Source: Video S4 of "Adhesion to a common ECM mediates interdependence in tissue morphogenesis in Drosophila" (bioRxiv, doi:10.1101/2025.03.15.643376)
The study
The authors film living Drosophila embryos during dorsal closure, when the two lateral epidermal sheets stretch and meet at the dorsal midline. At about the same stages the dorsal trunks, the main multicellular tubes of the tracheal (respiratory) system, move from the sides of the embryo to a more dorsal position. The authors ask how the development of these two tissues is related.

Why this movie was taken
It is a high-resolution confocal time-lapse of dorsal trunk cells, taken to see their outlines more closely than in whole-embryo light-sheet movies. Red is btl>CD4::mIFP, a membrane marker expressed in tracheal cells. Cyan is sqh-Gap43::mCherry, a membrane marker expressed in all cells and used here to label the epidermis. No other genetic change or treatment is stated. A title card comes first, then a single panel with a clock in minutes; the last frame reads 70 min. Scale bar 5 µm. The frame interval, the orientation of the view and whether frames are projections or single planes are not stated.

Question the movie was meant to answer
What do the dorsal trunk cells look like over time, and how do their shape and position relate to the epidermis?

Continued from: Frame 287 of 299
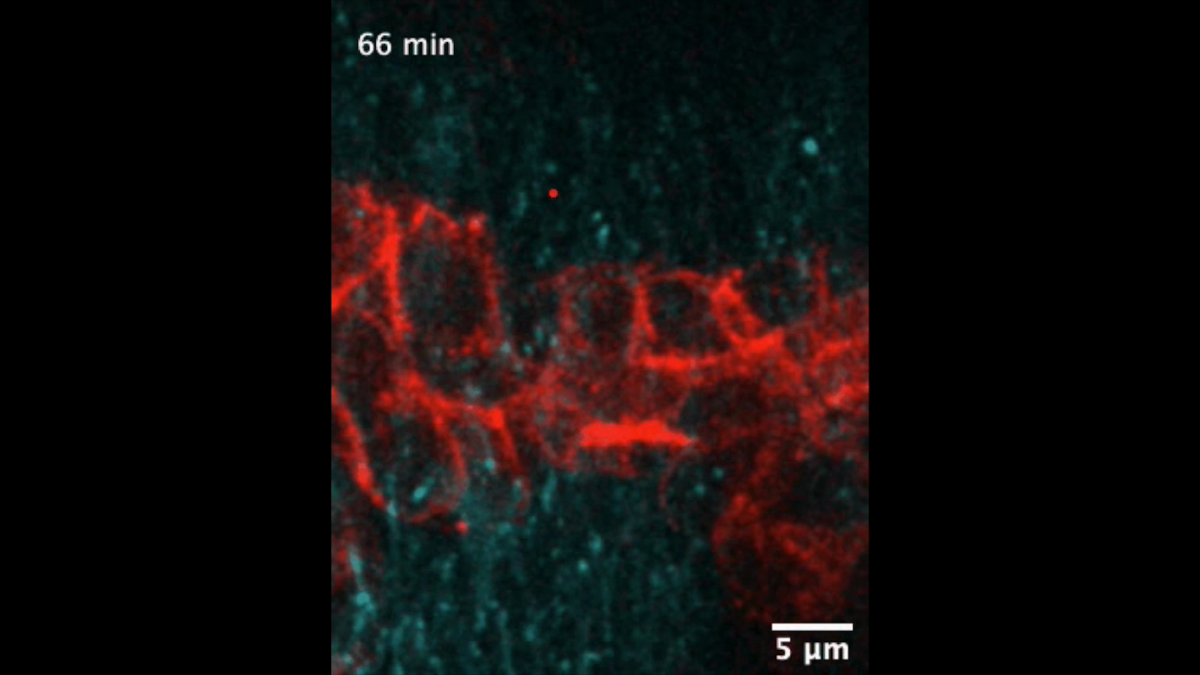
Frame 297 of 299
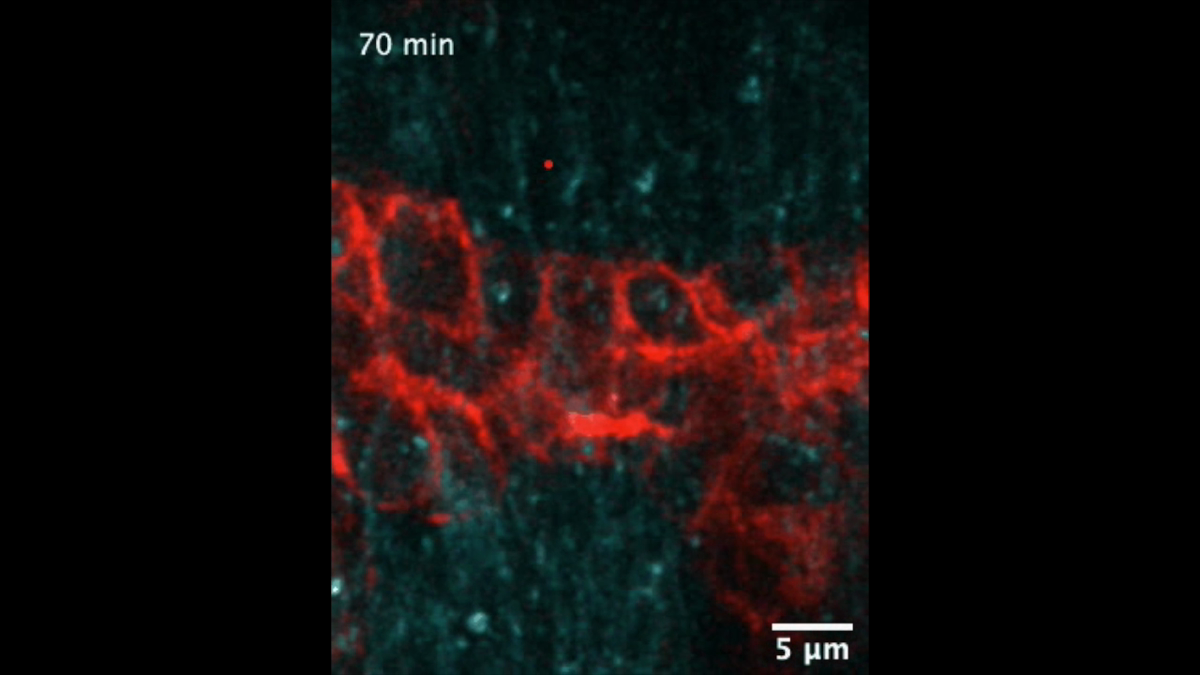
The trunk ends the movie as a cohesive tube with little protrusive activity, recovering some of its dorsal ground. From 66 to 70 min its apical lines and much of its dorsal front move only about 0.5 µm dorsally and over 1 µm sideways, largely as one body, so drift is again part of it. The domed cell keeps its length, and no finger or filopodium regrows from its corner.

The notch beside it is occupied by the dim cell, whose faint CD4::mIFP dorsal edge gives the front a slope rather than a gap. This cell has lain beside the domed cell since the first minutes, so the notch reflects its low labelling and lower edge, not a break in the epithelium.

The marker advances nearly 2 µm, widening its lead, so it probably does not follow the visible trunk edge. Gap43::mCherry shows only faint dorsoventral streaks ahead. Overall, the movie shows collective trunk movement with a basal protrusion that changes length but persists at one cell corner from about 2 to 64 min, and shorter-lived ones at neighbouring contacts; attachment and pulling remain plausible but unproven.

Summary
The dorsal trunk is an epithelial tube, its basal faces turned outward beneath the epidermis. At 0-2 min its cells form a continuous dorsal front, with a probable dorsal branch rising from it. The front moves about 11 µm dorsally by 24 min and about 17 µm by 36 min, fastest between 8 and 28 min (about 0.7 µm/min), with inner borders and ventral side shifting together, so the cells travel mainly as a sheet. In a whole-embryo recording from the same study the trunk moves about 18 µm in 44 min, so most of this advance is probably real, with some drift and depth change added. From about 38 min progress is small, with backward slips at 46-52 and 58-66 min.

One basal protrusion persists meanwhile at the same corner of the branch-base cell, beside a dimly labelled neighbour, from 2 to 64 min. It changes form: a faint filament at 2 min, a finger at 24 min, a 6 µm filopodium at 28 min, a stub at 30-32 min and a finger again until 64 min. Neighbouring contacts make shorter-lived processes, notably at 32 and 46-56 min. Actin turnover probably drives these changes. The same branch-base cell domes and lengthens basally around 40-46 min, while the spacing between the probable apical membranes stays near 4 µm. By 70 min the front is stepped and no long protrusion remains visible.

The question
Mostly answered for shape, partly for the relation to the epidermis. CD4::mIFP shows columnar-to-rounded trunk cells around two probable lumen-lining membranes, with a mostly level dorsal front and protrusions directed toward or beneath the epidermis (2, 24, 28, 36 and 50 min). The Gap43::mCherry pattern ahead of the trunk keeps a similar pace from 16 to 36 min, and the pattern ventral to it pauses and reverses with the trunk at 36-52 min; after about 58 min the match is unreliable. The tissues therefore move together. Overlap in depth suggests that they lie close, but no protrusion is shown attached to an epidermal cell. The movie supports proximity, a lasting protrusive site and joint movement, but cannot separate pulling, crawling and carriage, or fully remove drift.

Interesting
One cell corner keeps a protrusion for about an hour while its length varies between about 1 and 6 µm, and the other sites also lie at or near contacts between trunk cells. The site looks specialised and stable even if each filament is not. Basal ends of cell contacts may concentrate actin regulators or matrix receptors. Confidence is moderate, as few sites are visible and focus can hide filaments. Mosaic labelling with a tracheal actin reporter would show which cell makes each one.

Protrusion length and trunk speed are not tightly linked: the finger reached about 4.5 µm at 38 min while the trunk barely advanced. Protrusions may anchor or sense more than tow; epidermal tendon cells and matrix at muscle attachments are possible anchors, unlabelled here. Confidence is low to moderate. Cutting single protrusions by laser, with epidermal tracking in 3D, would test for recoil or slowing; tracheal-specific loss of integrin would test whether adhesion is needed.

The protruding cell lengthened from about 8.3 to 9.3 µm while its fingertip hardly moved (40-46 min). It may draw itself up to an anchored tip, or spread as the finger retracts. Confidence is low. Volumetric imaging of single cells with myosin and integrin reporters could distinguish these.

